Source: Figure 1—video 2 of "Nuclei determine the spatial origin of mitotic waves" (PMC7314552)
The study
The authors make cell-free cycling extracts from Xenopus laevis eggs, load them into thin Teflon tubes, and film them to learn how cell cycle timing is coordinated over long distances. Such extracts can alternate between interphase and mitosis in vitro without cells.

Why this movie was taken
Other movies follow the cycle with GFP-NLS, which depends on nuclei. Here a marker that does not rely on nuclei is used: fluorescently labelled tubulin (HiLyte Fluor 488), a microtubule reporter. The tube is 200 µm wide. Top: microtubule reporter (green). Bottom: the same tube in bright-field. No drug treatment is mentioned. The amount of added sperm nuclei is not clearly stated for this movie. The printed clock runs from 0.00 to 953.16 min (the caption says 15.68 h in 79 frames, so roughly 12 min per frame); the file repeats many frames. Scale bar 200 µm.

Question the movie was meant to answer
How do the microtubule signal and the bright-field appearance change over time and along the tube?

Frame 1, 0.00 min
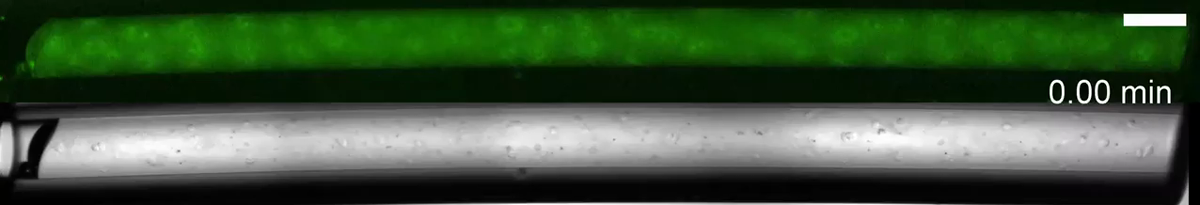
The tube holds undivided cytoplasm from crushed frog eggs: no cell membranes, but ribosomes, organelle membranes, tubulin, energy stores and the cell cycle machinery in one continuous column. In such extracts, newly made cyclin B activates Cdk1 and drives mitosis; Cdk1 then switches on APC/C, which destroys cyclin and returns the cytoplasm to interphase. Microtubules follow this clock: they grow long and stable in interphase and become short and fast-turning in mitosis as Cdk1 changes their regulators. Labelled tubulin enters both polymer and soluble pool, so its pattern and local intensity report assembly without needing a nucleus. The tube is far longer than diffusion can mix within one cycle, so the experiment asks whether distant regions keep time independently or are coordinated, perhaps by Cdk1 activity spreading from neighbour to neighbour.

At the start, tubulin fills the column up to the meniscus at its end, with soft, brighter patches dotted throughout. These could be early microtubule arrays or tubulin gathered around nuclei or membranes; individual filaments are not resolved. Bright-field shows scattered small bodies, possibly nuclei, vesicles or aggregates. Neither channel shows an obvious boundary between cycle states, and one frame cannot establish the phase.

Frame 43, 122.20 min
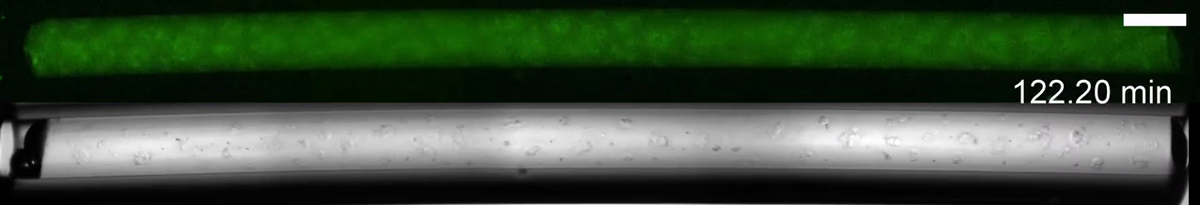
The cytoplasm is cycling: between these two interphase-like states it passed through three mitotic rounds. By 12 min the bodies in bright-field had vanished along the tube while tubulin gathered into compact bright foci, probably spindles or small asters; then the foci dispersed and the bodies reappeared. Most of the bodies are therefore probably nuclei, losing their envelopes as Cdk1 rises and rebuilding them once cyclin is destroyed, rather than inert aggregates.

The next two rounds showed foci first in one stretch, between the middle and the end opposite the air bubble. At 49 min bodies had cleared there while others persisted toward the bubble; by 61 min all were gone and bright foci lay only beside the bubble. At 86 min foci returned to that stretch, and by 98 min they had moved to two stretches nearer the bubble. By 110 min bodies were back first on the far side. Loss of bodies crossed about 2 mm within 12 min, faster than the roughly 60 µm/min of mitotic trigger waves in other extracts (PMC11237086), so slightly different local timing probably set this order. By 122 min the bodies are larger and more clustered, possibly nuclei enlarged by DNA replication or reassembling close together.

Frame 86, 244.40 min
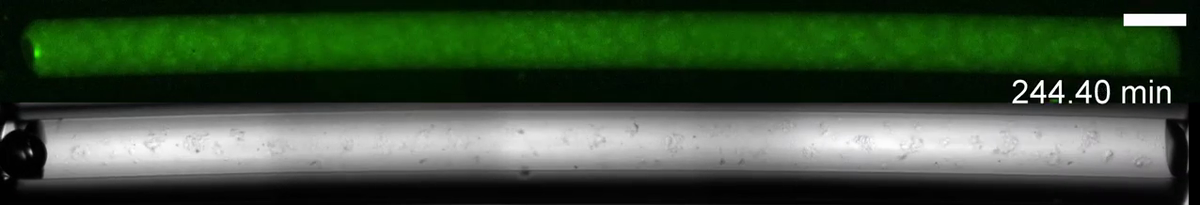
The cytoplasm went through two more mitotic rounds, and both began in the same stretch as before, so the timing is spatially organised. At 134 min tubulin condensed into spindle-like foci between the middle and the end opposite the air bubble, where bodies faded, while bodies persisted at both ends. By 147 min foci lay in the middle, nearer the bubble and at the far end, and bodies were already returning at the origin; a cluster right beside the bubble was the last to go. By 159 min bodies had reformed around the origin but not near the bubble.

The next round repeated this order about 49 min later. Foci appeared in that stretch at 183 min; by 195 min it had cleared and foci lay on both sides of it, with a third group nearer the bubble that may be a second starting site. From the origin, mitosis spread outward at very roughly 30–50 µm/min. Cdk1 activation passing between neighbours would explain it, though graded local timing could mimic a wave. By 244 min bodies are back along the whole tube, indicating interphase.

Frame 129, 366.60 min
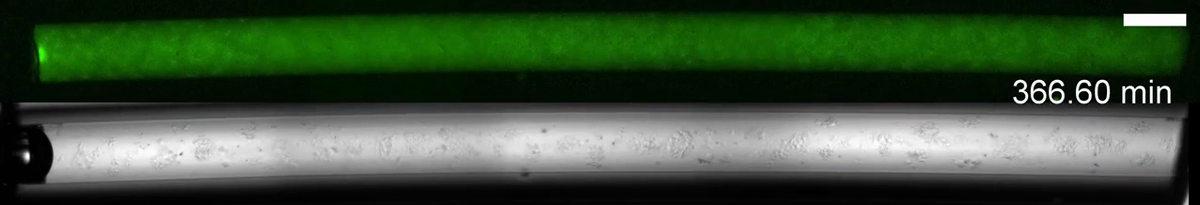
The cytoplasm went through one further mitotic round, which swept outward from the same stretch as before. By 257 min a few faint tubulin foci appeared there while bodies persisted; by 269 min spindle-like foci filled about 1.2 mm of it and the bodies there were gone. By 281 min that stretch had lost its foci too, and foci lay on either side, in the middle and at the far end. By 293 min foci had moved toward the bubble, where nearby bodies were still intact; by 306 min those had vanished and foci filled the last stretch up to the bubble. Bodies returned in the same order, so mitotic exit followed entry along the tube.

The front advanced roughly 45–65 µm/min, too steady and far for a diffusing signal alone, which favours neighbour-to-neighbour Cdk1 activation, although graded timing remains possible. The possible second starting site did not reappear, so one origin probably now sets the pace.

The clock is slowing: this round began about 75 min after the last, against 49 min before, and no new foci are visible by 367 min. Falling energy or slower cyclin synthesis could explain this. The reformed bodies form larger, irregular clusters, probably nuclei accumulating.

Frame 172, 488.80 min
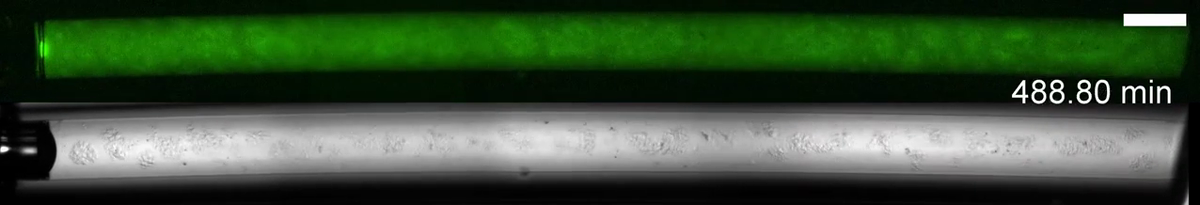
The cytoplasm completed one more mitotic round, this time from two starting places. Nuclei looked intact everywhere at 379 min; by 391 min faint tubulin foci appeared between the middle and the end opposite the bubble, and nuclei there began to vanish. By 403 min nuclei were missing over more than 1 mm, and spindle-like foci flanked a short gap that had held few nuclei. By 415 min a separate group of foci lay beside the bubble while nuclei still persisted between it and the front from the usual origin. One outward wave cannot reach the bubble before the cytoplasm in between, so a second site near the bubble started its own mitosis. By 428 min almost all nuclei were gone; at 440 min a nuclear cluster was reforming beside the bubble while the far end still held foci.

The fronts leaving the usual origin moved at very roughly 35–45 µm/min.

The slowing has become pronounced, with about 135 min between starts instead of 75. Tubulin foci are now large and irregular, probably merged or crowded spindles. The cluster beside the bubble roughly doubled in width to about 85 µm by 489 min, probably several nuclei growing together in interphase.

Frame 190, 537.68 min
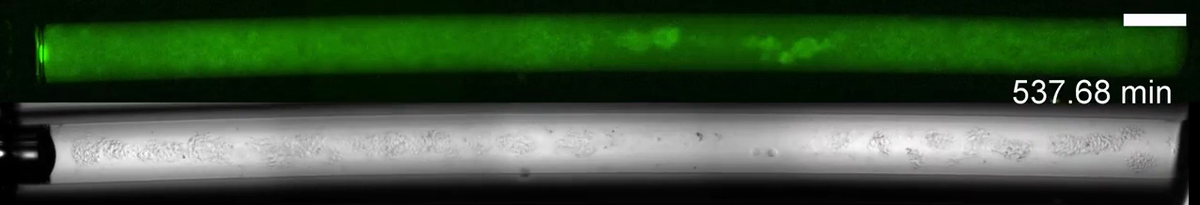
The cytoplasm spent most of this interval in a long interphase and has just entered mitosis again from its usual starting stretch, between the middle and the end opposite the bubble. At 525 min the nuclear clusters there are still intact. By 538 min, nuclei are missing over roughly 600–700 µm, and large, irregular tubulin foci, probably merged or crowded spindles, flank a short gap of about 200 µm. The gap held almost no nuclei beforehand, so it probably just lacks spindles. Nuclei toward both ends remain intact, so Cdk1 activation is probably still local.

The previous round looked much the same at 403 min, about 135 min ago, so the slowing appears to have levelled off, at least for this cycle.

During the long interphase, the clusters near the bubble enlarged and spread into a nearly continuous row, consistent with continued nuclear growth. The soft tubulin patches evened out along much of the tube before foci appeared, possibly because interphase arrays were being remodelled as Cdk1 rose.

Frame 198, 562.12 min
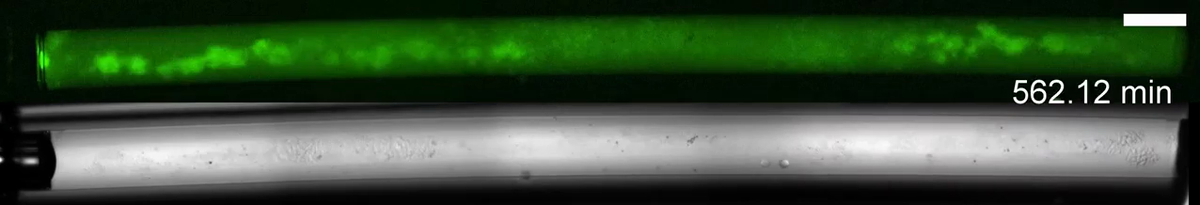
Mitosis has swept most of the tube, again from two origins. At 550 min spindle-like tubulin foci appear beside the bubble and separately spread out from the usual starting stretch, while nuclei persist between the two groups. A single outward wave cannot do this, so the site near the bubble has started its own front for the second round running. By 562 min the fronts have nearly met: foci near the bubble have brightened as more tubulin collects there, and only nuclear remnants lie between. At the far end, nuclei are still intact.

Around the origin, foci dispersed over roughly 1.2 mm within about 12 min, probably as cyclin destruction switched Cdk1 off, but no nuclei have clearly re-formed yet. The short gap seen at 538 min barely widened by 550, which supports the view that it lacked spindles rather than having already exited.

The main fronts covered roughly 30–40 µm/min, slower than the single sweep after 257 min, consistent with weaker Cdk1 activation in ageing extract.

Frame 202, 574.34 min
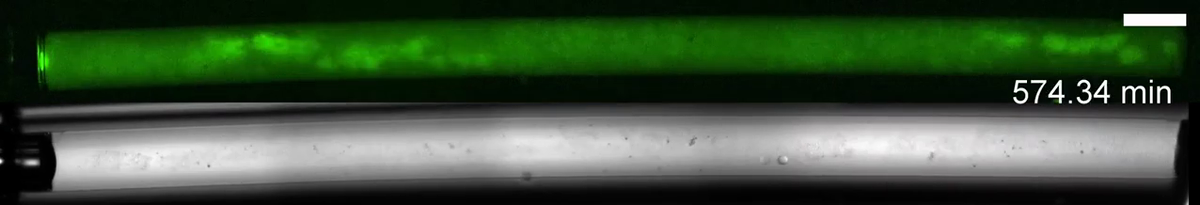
Mitosis has now reached all of the tube, and mitotic exit is following it from both origins. The last intact nuclear cluster, at the far end, has broken down and tubulin foci now occupy that stretch. The faint nuclear remnants between the two fronts are also gone, and foci have gathered where they lay, so the fronts have met.

Foci closest to the bubble dispersed over roughly 270 µm while those farther in stayed bright, and on the far side the trailing edge of the foci moved outward by about 290 µm. Exit therefore runs in the same order as entry, at very roughly 20–25 µm/min, probably as each region destroys its own cyclin. No foci reappear behind either front, as expected if cytoplasm that has just lost its cyclin cannot be re-triggered and colliding waves cancel.

Faint texture beside the bubble may be the first nuclei re-forming, but none is clearly resolved yet.

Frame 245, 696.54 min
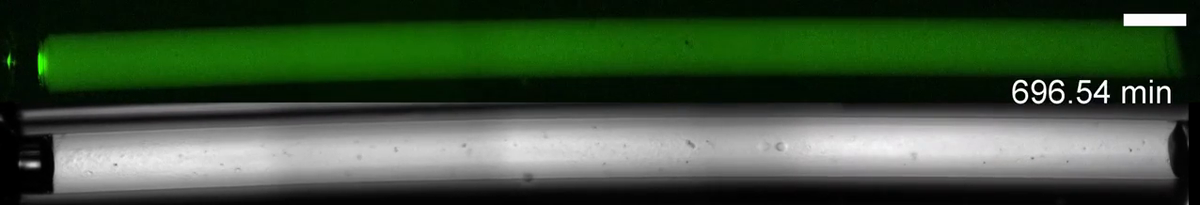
The cytoplasm completed mitotic exit, briefly rebuilt nuclei, and then apparently stopped cycling. By 587 min the tubulin foci had dispersed along the whole tube, and soft patches had returned as nuclei re-formed beside the bubble, in the middle and around the usual origin.

This interphase did not last. By 599 min tubulin had already smoothed out over roughly the last quarter, at the far end; by 611 min over about half the tube, with most far-side nuclei gone; and by 623 min everywhere, as the clusters in the middle and beside the bubble broke down too, leaving only granular material. No spindle-like foci accompany this loss, and it comes much sooner than the previous 135 min period predicts, so an ordinary mitosis is unlikely.

The loss ran from the far end toward the bubble, over about 3.5 mm in at most 37 min. Apoptosis, which removes microtubule signal in other extracts, spreads from one site at only about 28 µm/min (PMC11237086), so it would need several starting points. Tubulin then stays even to 697 min, with no nuclei re-forming, so organised arrays are probably gone. Failing energy supply, arrest with Cdk1 active, or apoptosis could each explain this; these markers cannot separate them.

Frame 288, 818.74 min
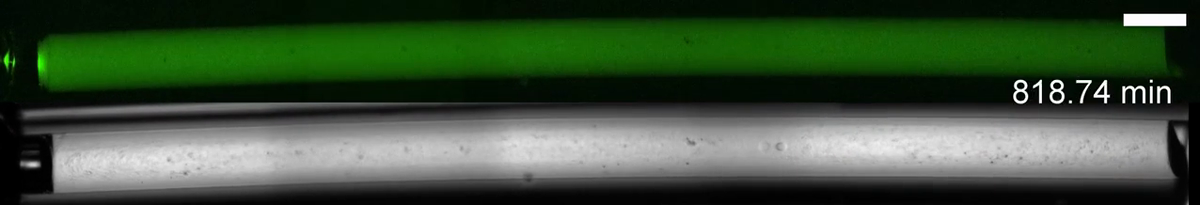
The cytoplasm stays arrested and is now slowly coarsening instead of cycling. Tubulin remains even along the whole tube, with no foci or returning soft patches, and no nuclei re-form. About 255 min have passed since the last mitosis swept through at 562 min, nearly twice the previous 135 min period, so this is more than a late cycle: the oscillator has probably stopped. The tubulin reporter has not faded noticeably, so its even pattern probably reflects loss of large-scale microtubule organisation rather than loss of label, although single filaments are unresolved.

Small dark granules accumulate gradually from about 730 min, becoming most evident toward both ends by 819 min. They neither vanish and return together nor spread as a clear front, unlike the earlier nuclei. They are probably clumping membranes or aggregating protein in failing extract. The cytoplasm shows none of the spindles that marked its earlier mitoses, which argues against ordinary mitosis, but some extracts in other work arrest in mitosis with their microtubules depolymerised (PMC11237086). Such an arrest, energy exhaustion and the aftermath of apoptosis all remain possible.

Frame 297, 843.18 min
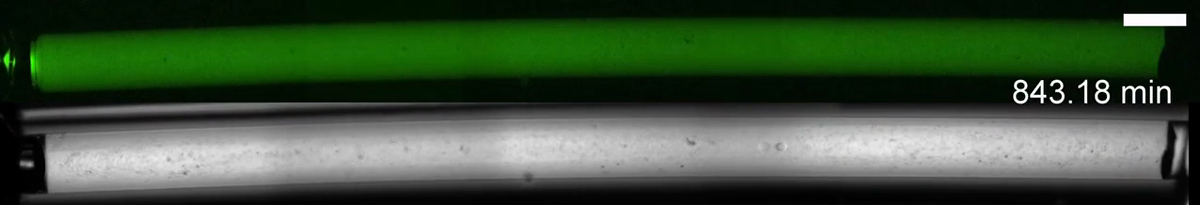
The cytoplasm shows no sign of restarting its cycle. Tubulin stays even along the whole tube, with no spindle-like foci or soft patches, and no nuclei re-form. About 280 min have now passed since mitosis swept through at 562 min, just over two of the last 135 min periods, which strengthens the view that the oscillator has stopped rather than slowed.

The coarsening has almost paused too: most dark granules keep their positions and sizes. By 843 min the menisci at both ends have shifted roughly 20 µm the same way, away from the far end, probably through bubble expansion or evaporation rather than contraction of the cytoplasm. The granules did not visibly shift with them, so many have probably settled or stuck to the tube wall, as inert debris would. Some granules may therefore mark sedimented material rather than ongoing aggregation. Energy exhaustion and post-apoptotic breakdown still cannot be told apart.

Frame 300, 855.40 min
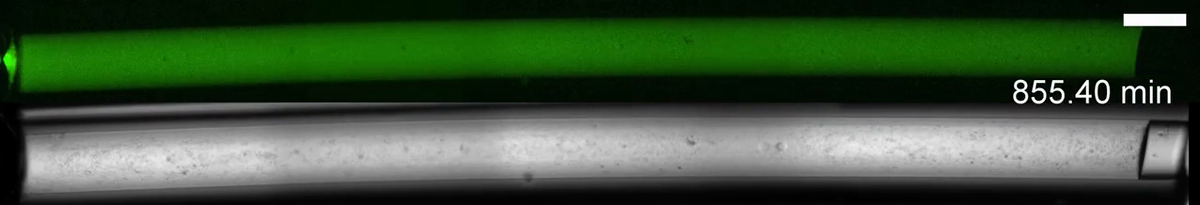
The cytoplasm stays arrested: tubulin is even along the whole tube, no spindle-like foci or soft patches return, and no nuclei re-form, about 293 min after mitosis swept through at 562 min.

What moved is the column as a passive plug. Both menisci slid the same way by roughly 75 µm, much further than last time, while the column's length changed little. This argues against contraction of the cytoplasm and against much evaporation from it, so a pressure change, such as a gas bubble expanding, is more likely.

The dark granules did not travel with the fluid, and the newly occupied stretch behind the advancing meniscus is nearly free of them although tubulin fills it. This strengthens the view that many granules have settled on or stuck to the wall as debris, while labelled tubulin remains mobile, probably largely unpolymerised or in short polymers. The cause of arrest remains unresolved.

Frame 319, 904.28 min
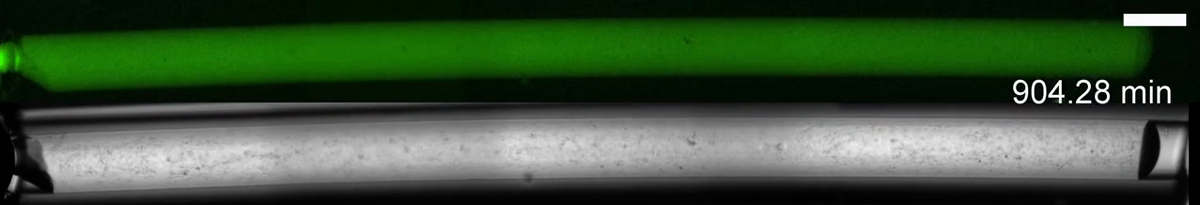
The cytoplasm remains arrested, yet it keeps coarsening. Tubulin is still even along the column, with no spindle-like foci or soft patches, and no nuclei re-form, about 342 min after mitosis swept through at 562 min. That is roughly two and a half of the last 135 min periods, so recovery of the oscillator now looks very unlikely. Dark granules become more numerous and distinct along the whole tube, covering close to twice the area they did at 855 min, so clumping of membranes or protein is continuing.

The column's ends moved only passively. Between 868 and 880 min the end that had advanced earlier partly gave way: the cytoplasm withdrew by roughly 100 µm along one wall but held on at the other. At the opposite end, the meniscus bulged outward by about 40–50 µm. Both shapes then stayed nearly fixed to 904 min. One abrupt step at the two ends together suggests a gas or oil pocket pushing in, rather than motor-driven contraction, which would be expected to pull both ends inward.

Tubulin fills the new bulge, so it still flows with the fluid, while existing granules keep their positions, as wall-bound or settled material would. The cause of arrest remains unresolved.

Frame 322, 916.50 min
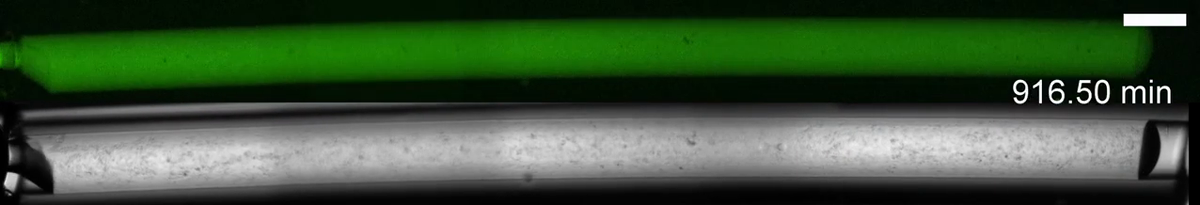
The cytoplasm remains arrested, and nothing along the column suggests recovery. Tubulin stays even, with no spindle-like foci or soft patches, and no nuclei re-form, about 354 min after mitosis swept through at 562 min. The dark granules keep their positions, as expected of settled or wall-bound debris, but they are still slowly increasing in number and contrast, so the cytoplasm has not reached a fixed end state.

The other change is local and passive, at the end that gave way earlier. Its surface settles into a smoother curve while its edge on the withdrawn side stays pinned, and the opposite meniscus does not move. A small pool of labelled tubulin just beyond that surface dims, probably because a remnant of extract drained or shifted as the interface relaxed, rather than because microtubules disassembled. With no matching movement at the other end, this looks like local surface tension rather than another pressure-driven step or any contraction of the cytoplasm. The cause of arrest remains unresolved.

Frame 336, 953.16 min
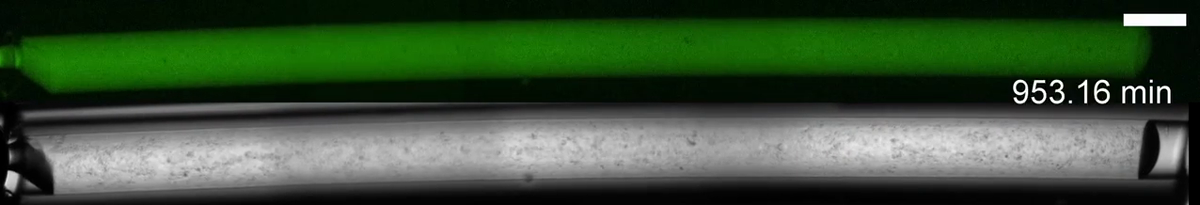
The cytoplasm ends the movie arrested but still coarsening. Tubulin stays even along the column, no spindle-like foci or nuclei return, and both menisci hold their positions. Dark granules stay in place but keep growing denser along the tube, so material is still clumping in the failing extract. About 391 min have passed since mitosis swept through at 562 min, nearly three of the last 135 min periods, so the stop is probably permanent. Tubulin still fills the column, so loss of the reporter does not explain the missing structures.

Over the whole movie, the cytoplasm completed about eight mitotic rounds, at intervals that lengthened from roughly 35–50 to about 135 min. Tubulin foci appeared as the bright-field nuclei vanished. The second and later rounds each started in the same stretch; the early ones crossed the tube almost at once, later ones spread outward as slower fronts, and in the last two rounds a second origin near the bubble sent out a front that met the first. That supports mitotic waves in the later rounds, probably carried by neighbour-to-neighbour Cdk1 activation, although Cdk1 was not measured and graded local timing is not excluded. What ended the cycling remains unresolved.

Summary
The tube holds undivided egg cytoplasm in which the Cdk1–cyclin B oscillator, known from other work, alternates interphase and mitosis. In interphase, probable nuclei were visible in bright-field and tubulin lay in soft patches. In mitosis, nuclei vanished while tubulin gathered into spindle-like foci. Cyclin destruction probably then switched Cdk1 off, foci dispersed and nuclei re-formed.

The cytoplasm completed about eight rounds, first visible near 12, 49, 86, 134, 183, 257, 391 and 538 min. Intervals lengthened from about 35–50 to about 135 min. From 49 min, mitosis repeatedly began between the middle and the end opposite the bubble. Early rounds crossed the tube almost at once (about 2 mm within 12 min); later ones spread outward at roughly 30–65 µm/min. In the last two rounds a second front started near the bubble and met the first (415–428 and 550–574 min). Nuclei re-formed briefly from 587 min, were lost by 623–635 min without foci, and never returned. Tubulin stayed even to 953 min, while granules accumulated to the end and the column shifted passively.

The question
The movie answers the question clearly for pattern, partly for mechanism. Tubulin alternates between soft patches and bright foci, and foci appear where bright-field nuclei disappear, so the two channels report the same transition. Along the tube this change is staggered: foci and nuclear loss move outward from a recurring origin at 183–208, 257–306, 391–440 and 538–574 min. At 488 min nuclei and soft patches fill the column; at 574 min foci remain in two outlying groups while the middle has already lost them. After 635 min neither pattern returns. The change from near-synchronous rounds to slower fronts matches other extracts, where early mitoses probably reflect small timing differences and later ones travel as trigger waves near 60 µm/min (PMC7755385, PMC11237086). Frames 12 min apart limit speeds. Cdk1 was not measured, and nuclei were probably present, so nucleus-independent coordination is not tested here.

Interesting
1. The last interphase ended early: tubulin patches vanished first at the far end (599 min) and everywhere by 623 min, nuclei followed, and no foci formed. This crossed about 3.5 mm in at most 37 min, too fast for one apoptotic wave at the reported 28 µm/min (PMC11237086), so apoptosis would need several starting points; energy failure or an abnormal Cdk1-active arrest are alternatives. I am confident of the loss, not its cause. A caspase sensor, ATP measurements and a Cdk1 sensor, with caspase inhibitor or energy mix added, would separate them.

2. Nuclear clusters and tubulin foci became larger and more irregular over successive rounds. In the companion GFP-NLS movie, late clusters of similar size are patchworks of many small import-competent bodies, which suggests crowded nuclei rather than one fused nucleus. The enlargement is clear; fusion is a guess. Labelled histone at 1 min intervals would show whether chromatin masses merge.

3. Mitosis kept starting in one stretch, and late on also near the bubble. Locally concentrated nuclei, or conditions at the air interface, might speed the clock; in other extracts mitosis commonly starts at sperm nuclei (PMC7755385), and a companion movie's caption reports waves from sparse nuclei but none travelling without nuclei. The main origin's recurrence is fairly certain, its cause here unknown. Mapping labelled nuclei in the same tube, and sealing ends with oil, would test both ideas.

